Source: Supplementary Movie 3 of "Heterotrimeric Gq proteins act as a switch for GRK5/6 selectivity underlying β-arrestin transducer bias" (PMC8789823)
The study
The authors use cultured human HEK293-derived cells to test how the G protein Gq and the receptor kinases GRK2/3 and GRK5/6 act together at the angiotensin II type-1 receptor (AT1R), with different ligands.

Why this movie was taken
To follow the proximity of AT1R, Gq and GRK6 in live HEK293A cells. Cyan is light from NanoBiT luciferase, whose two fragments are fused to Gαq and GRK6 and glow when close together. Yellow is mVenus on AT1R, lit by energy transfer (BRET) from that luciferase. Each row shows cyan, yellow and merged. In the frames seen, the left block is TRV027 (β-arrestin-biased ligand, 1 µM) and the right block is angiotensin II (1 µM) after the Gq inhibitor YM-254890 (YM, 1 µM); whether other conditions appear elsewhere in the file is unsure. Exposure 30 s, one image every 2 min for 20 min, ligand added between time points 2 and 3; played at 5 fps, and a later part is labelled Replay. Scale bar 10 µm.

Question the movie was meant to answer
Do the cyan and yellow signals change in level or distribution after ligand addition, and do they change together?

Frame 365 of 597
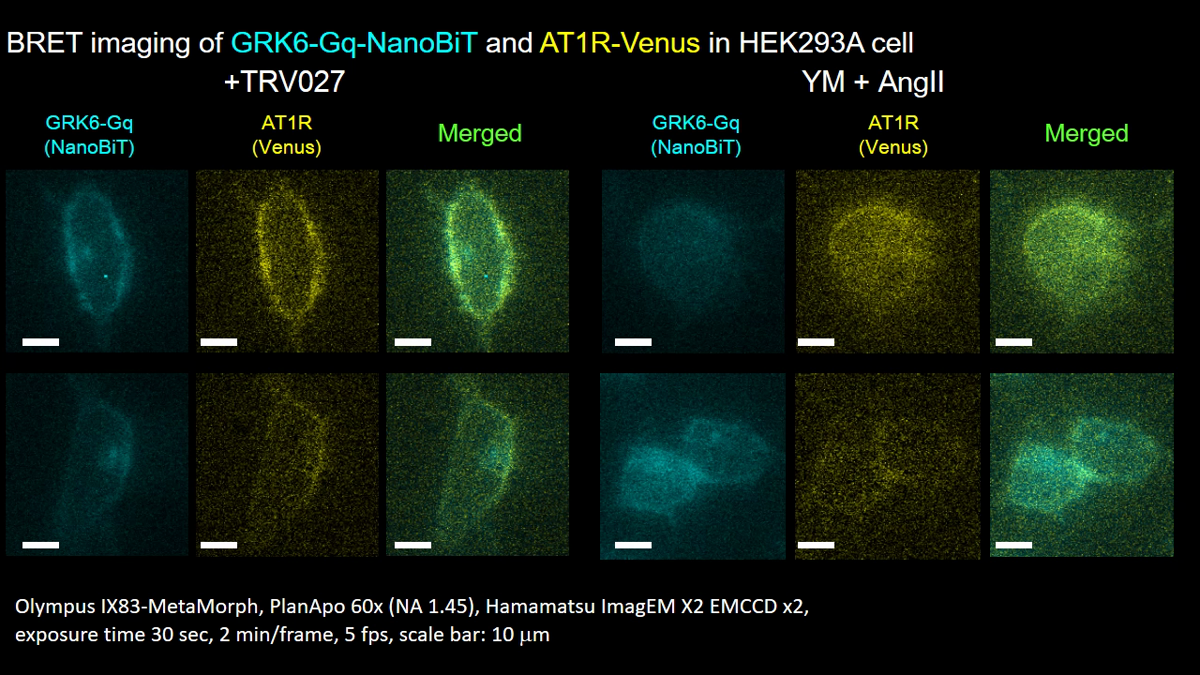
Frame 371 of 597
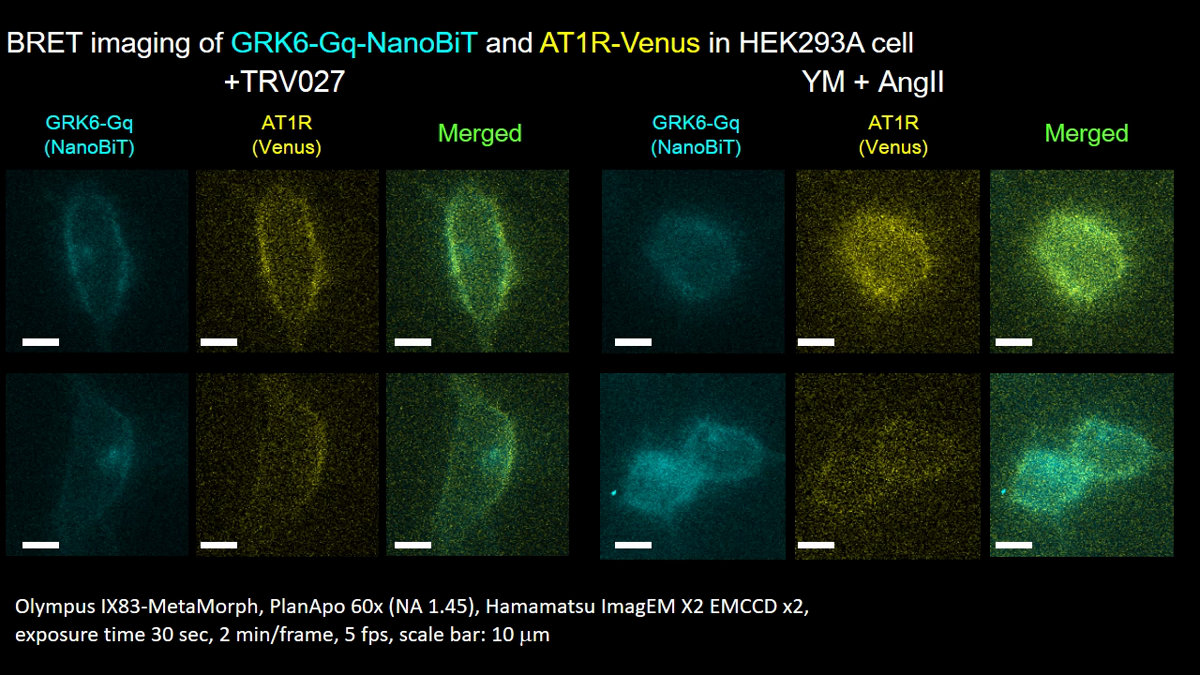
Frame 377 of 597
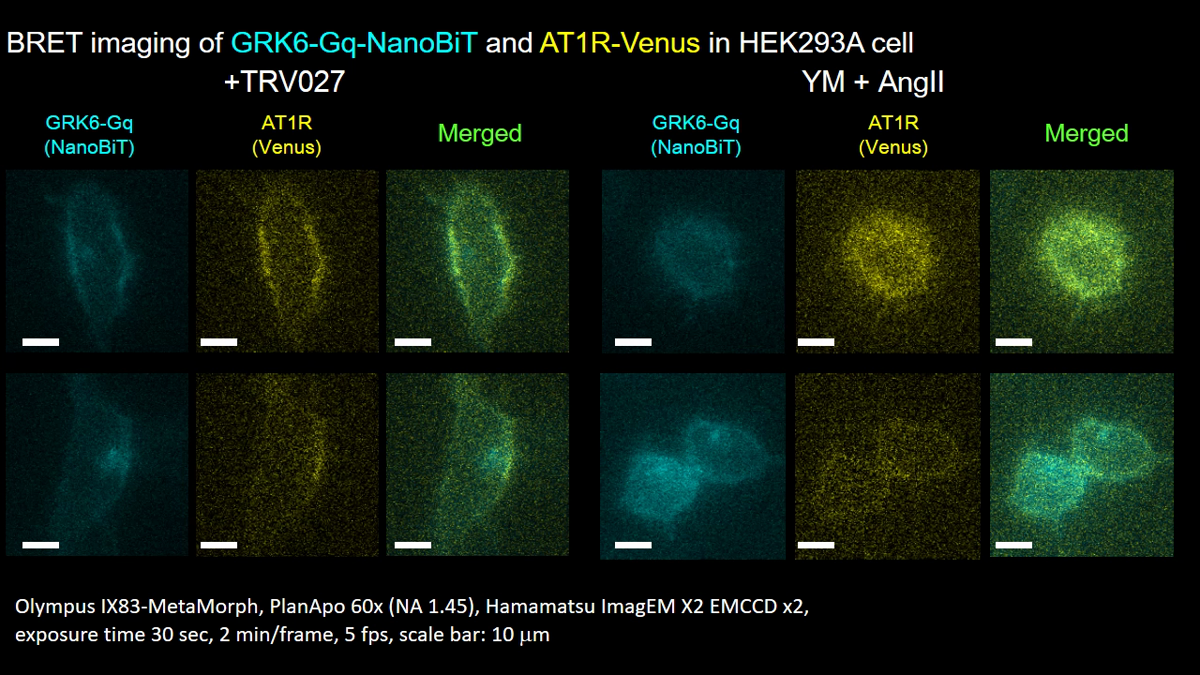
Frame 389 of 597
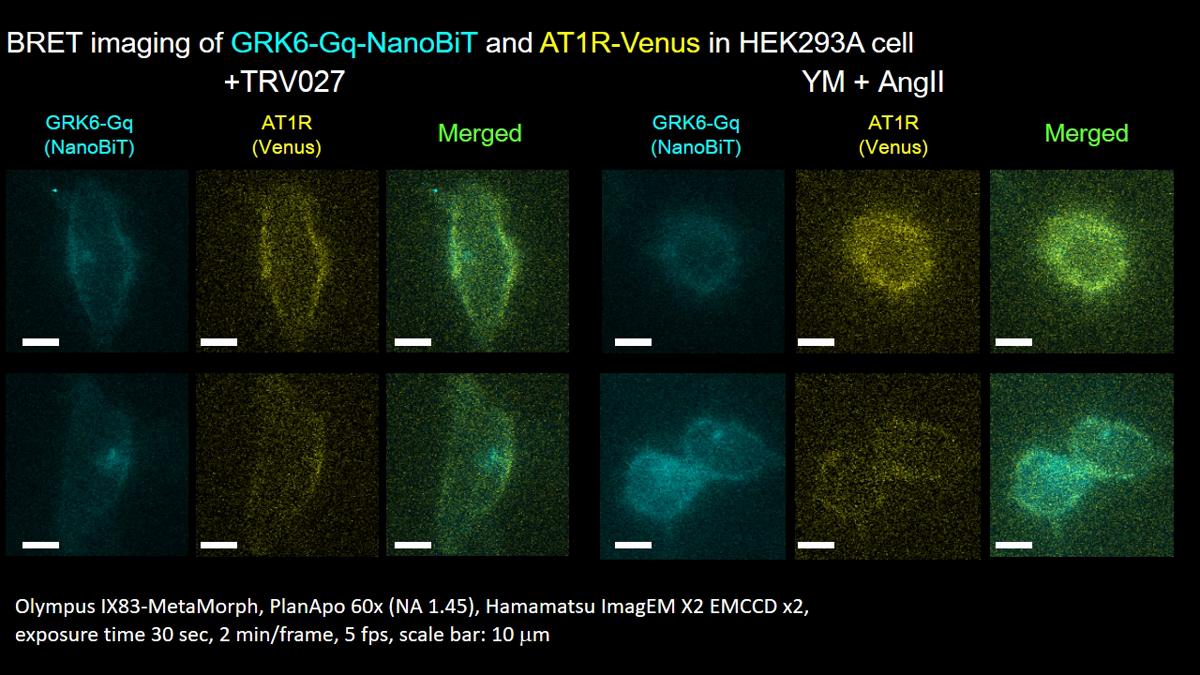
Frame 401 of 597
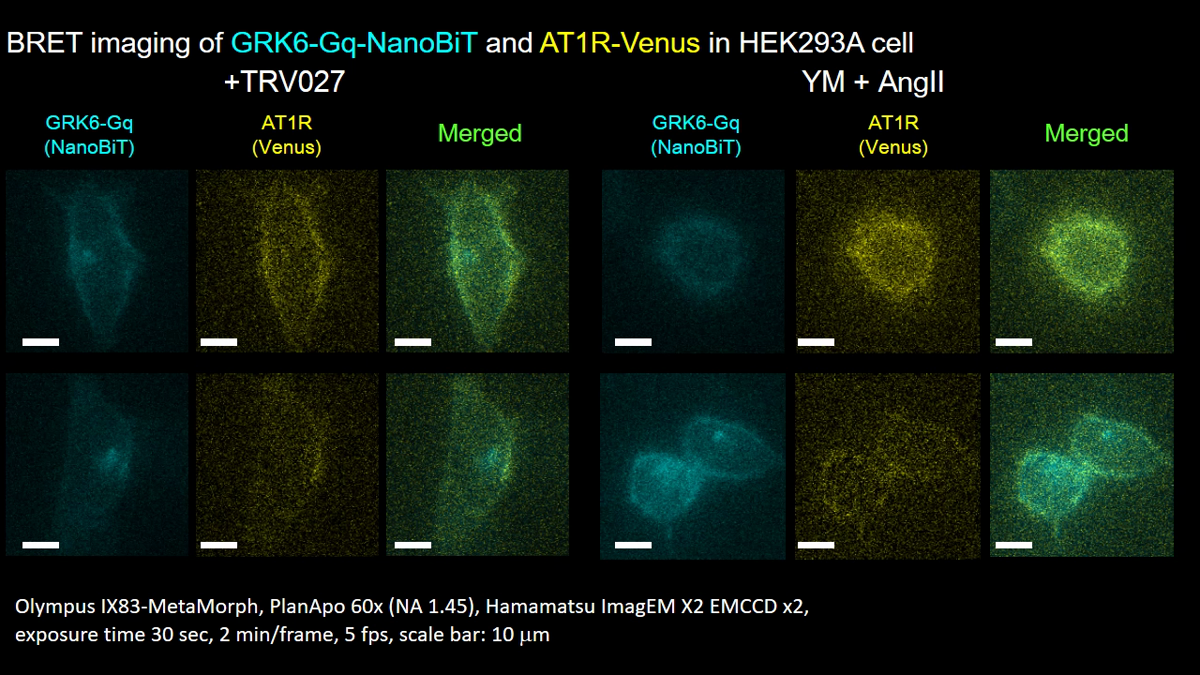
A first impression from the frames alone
Rapid contraction on AngII only when Gq is blocked. The upper cell changes from a ragged sheet about 28 µm across to a compact cell about 26 µm across between time points 3 and 4, and the pair draws in over the same few minutes. Contraction then nearly plateaus. Vehicle, AngII-alone and TRV027 cells did not round. The cells were still spread in YM before AngII, so the timing points to the combination. AT1R can couple to G12/13 and Rho drives contraction (established). That active Gq normally restrains or masks this contraction is a guess, and coupling alone does not explain why YM is needed.

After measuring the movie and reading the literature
Cells shrink after AngII with Gq blocked
Minutes after angiotensin II was added, all three cells seen with their Gq protein blocked pulled in within one two-minute step and two of the three stayed smaller, but there is no inhibitor-only control and a focus shift is not excluded, so neither the hormone nor the block can be credited yet.

The tests that would show a cause are missing: there is no YM-plus-vehicle time course, AT1R blocker, ROCK inhibitor or focus control. What follows is therefore a description of three cells.

After angiotensin II is added to HEK293A cells pretreated with the Gq inhibitor YM, all 3 of 3 cells have a smaller outline at time point 4 than at time point 3, and 2 of 3 stay smaller. The upper cell holds about 720 µm² through the first image after ligand, loses 19% in that step and ends 27% down. The lower left cell ends 20% down. The lower right cell steps down too but recovers to within 3% of its area before the step. No control outline steps in area: two vehicle, three AngII, two TRV027. The first reader's diameters understate the upper cell.

Several measurements cut against contraction. Filled sheets become rings, the pair's edges sharpen, and the upper TRV027 cell changes brightness abruptly in the same interval. A shift of focus would do this. Both lower cells were also already shrinking, the left one before ligand. I still favour real retraction in the upper and lower left cells: in the upper cell one side moves in almost 5 µm while the other stays, with edge sharpness unchanged at the step, and a thin fibre shows at the pair's lower edge. By eye, two further cells in Supplementary Fig. 17g lose a pointed corner.

The mechanism is inference. In the same cell line NK1R causes contraction and blebbing without Gq and through ROCK, and GPR55 causes rounding with RhoA peaking at 2.5-5 minutes. That AngII does this only when Gq is blocked is not supported: the YM cells started flatter, and one faint TRV027 cell in Supplementary Fig. 17g also looks compacted, although the two TRV027 movie cells enlarge. What remains new is only the three-cell observation.

The paper prints these images (Fig. 6h, Supplementary Fig. 17g) but plots intensity and BRET ratio; keyword searches found no comment on cell shape. One caution: intensity was the mean in hand-cropped regions. In the upper cell, mean cyan went 27 to 33 at the step while integrated cyan went 258 to 253, so shrinkage can prop up a mean. Over the whole series both fall (mean 30 to 26, integrated 277 to 181). Whether this matters for the cells the paper quantified is unknown.

The decisive experiment is YM plus vehicle, and YM plus AngII with and without a ROCK inhibitor, in many cells with focus lock.

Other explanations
1) Focus shift from cell base to mid-plane between TP3 and TP4 (about 0.25 as main cause). For: sheets become rings; pair sharpness rises; bright neighbours blur and a faint corner cell gains a ring in Supp. Fig. 17g; TRV027 and AngII cells change appearance too. Whether the two YM panels share a field is unknown. Against: ligand was added between TP2 and TP3, one interval earlier; one-sided edge movement and unchanged sharpness in the upper cell; lost corners. The perinuclear spot used as a focus marker was inconclusive.
2) YM, substrate buffer or imaging stress, independent of AngII (about 0.2). For: no YM+vehicle control; left cell 424 -> 407 before ligand, 397 at TP3. Against: upper cell flat over TP1-3; vehicle cells stable without YM; the related inhibitor FR900359 alone did not appreciably alter morphology by DMR.
3) Starting-shape bias, likely a contributor to 'only with YM': the YM cells began spread, several controls were already compact or spindle-shaped.
4) Also with TRV027: in Supp. Fig. 17g one faint cell looks compacted and one bright ring cell smaller (by eye); the 2 TRV027 cells in the movie enlarge.
5) Segmentation or display artefact: rejected for the upper cell; for the right lower cell the lasting change is within threshold uncertainty.

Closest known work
Nearest: PMC3179504 (opened in part). NK1R, also Gq-coupled, in HEK293: agonist causes contraction and blebbing, Gq-independent and Rho/ROCK-dependent. Same: cell line, receptor class, rapid shape change. Differs: NK1R, blebbing, no Gq inhibitor needed.
PMC3443220 (opened in part): same system; blebbing calcium-independent and ROCK-dependent.
PMC9504244 (opened in part): LPI/GPR55 rounds HEK293 through RhoA/ROCK, RhoA peak 2.5-5 min.
PMC8024710 (opened in part): FR/YM separate Gq from non-Gq shape (DMR) responses in HEK cells; FR alone did not appreciably alter morphology. No AT1R.
PMC8789823 (source, opened): prints the images without describing shape.
PMC3688948 (abstract only): PAR2 couples to Gq and G13; G13 drives Rho kinase.
Left as new: only that 3 AT1R-expressing HEK293A cells drew in after AngII under YM. No report of this in 7 searches of titles and abstracts, which is a limited search.

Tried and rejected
Replay frames as replicates: rejected. Threshold or channel artefact: rejected for the upper cell. Pure blur: not supported in the upper cell (edge sharpness unchanged); open for the pair. Perinuclear spot as focus marker: contrast 40 at TP1, 23 at TP3, 25 at TP4, 42 at TP8; inconclusive. Whole-pair mask: unreliable, replaced by per-cell masks. Pair yellow area: too noisy. AngII upper-cell area: contour leaks, not used. Movies 1 and 2: unusable. Supp. Fig. 17g cells: judged by eye only.

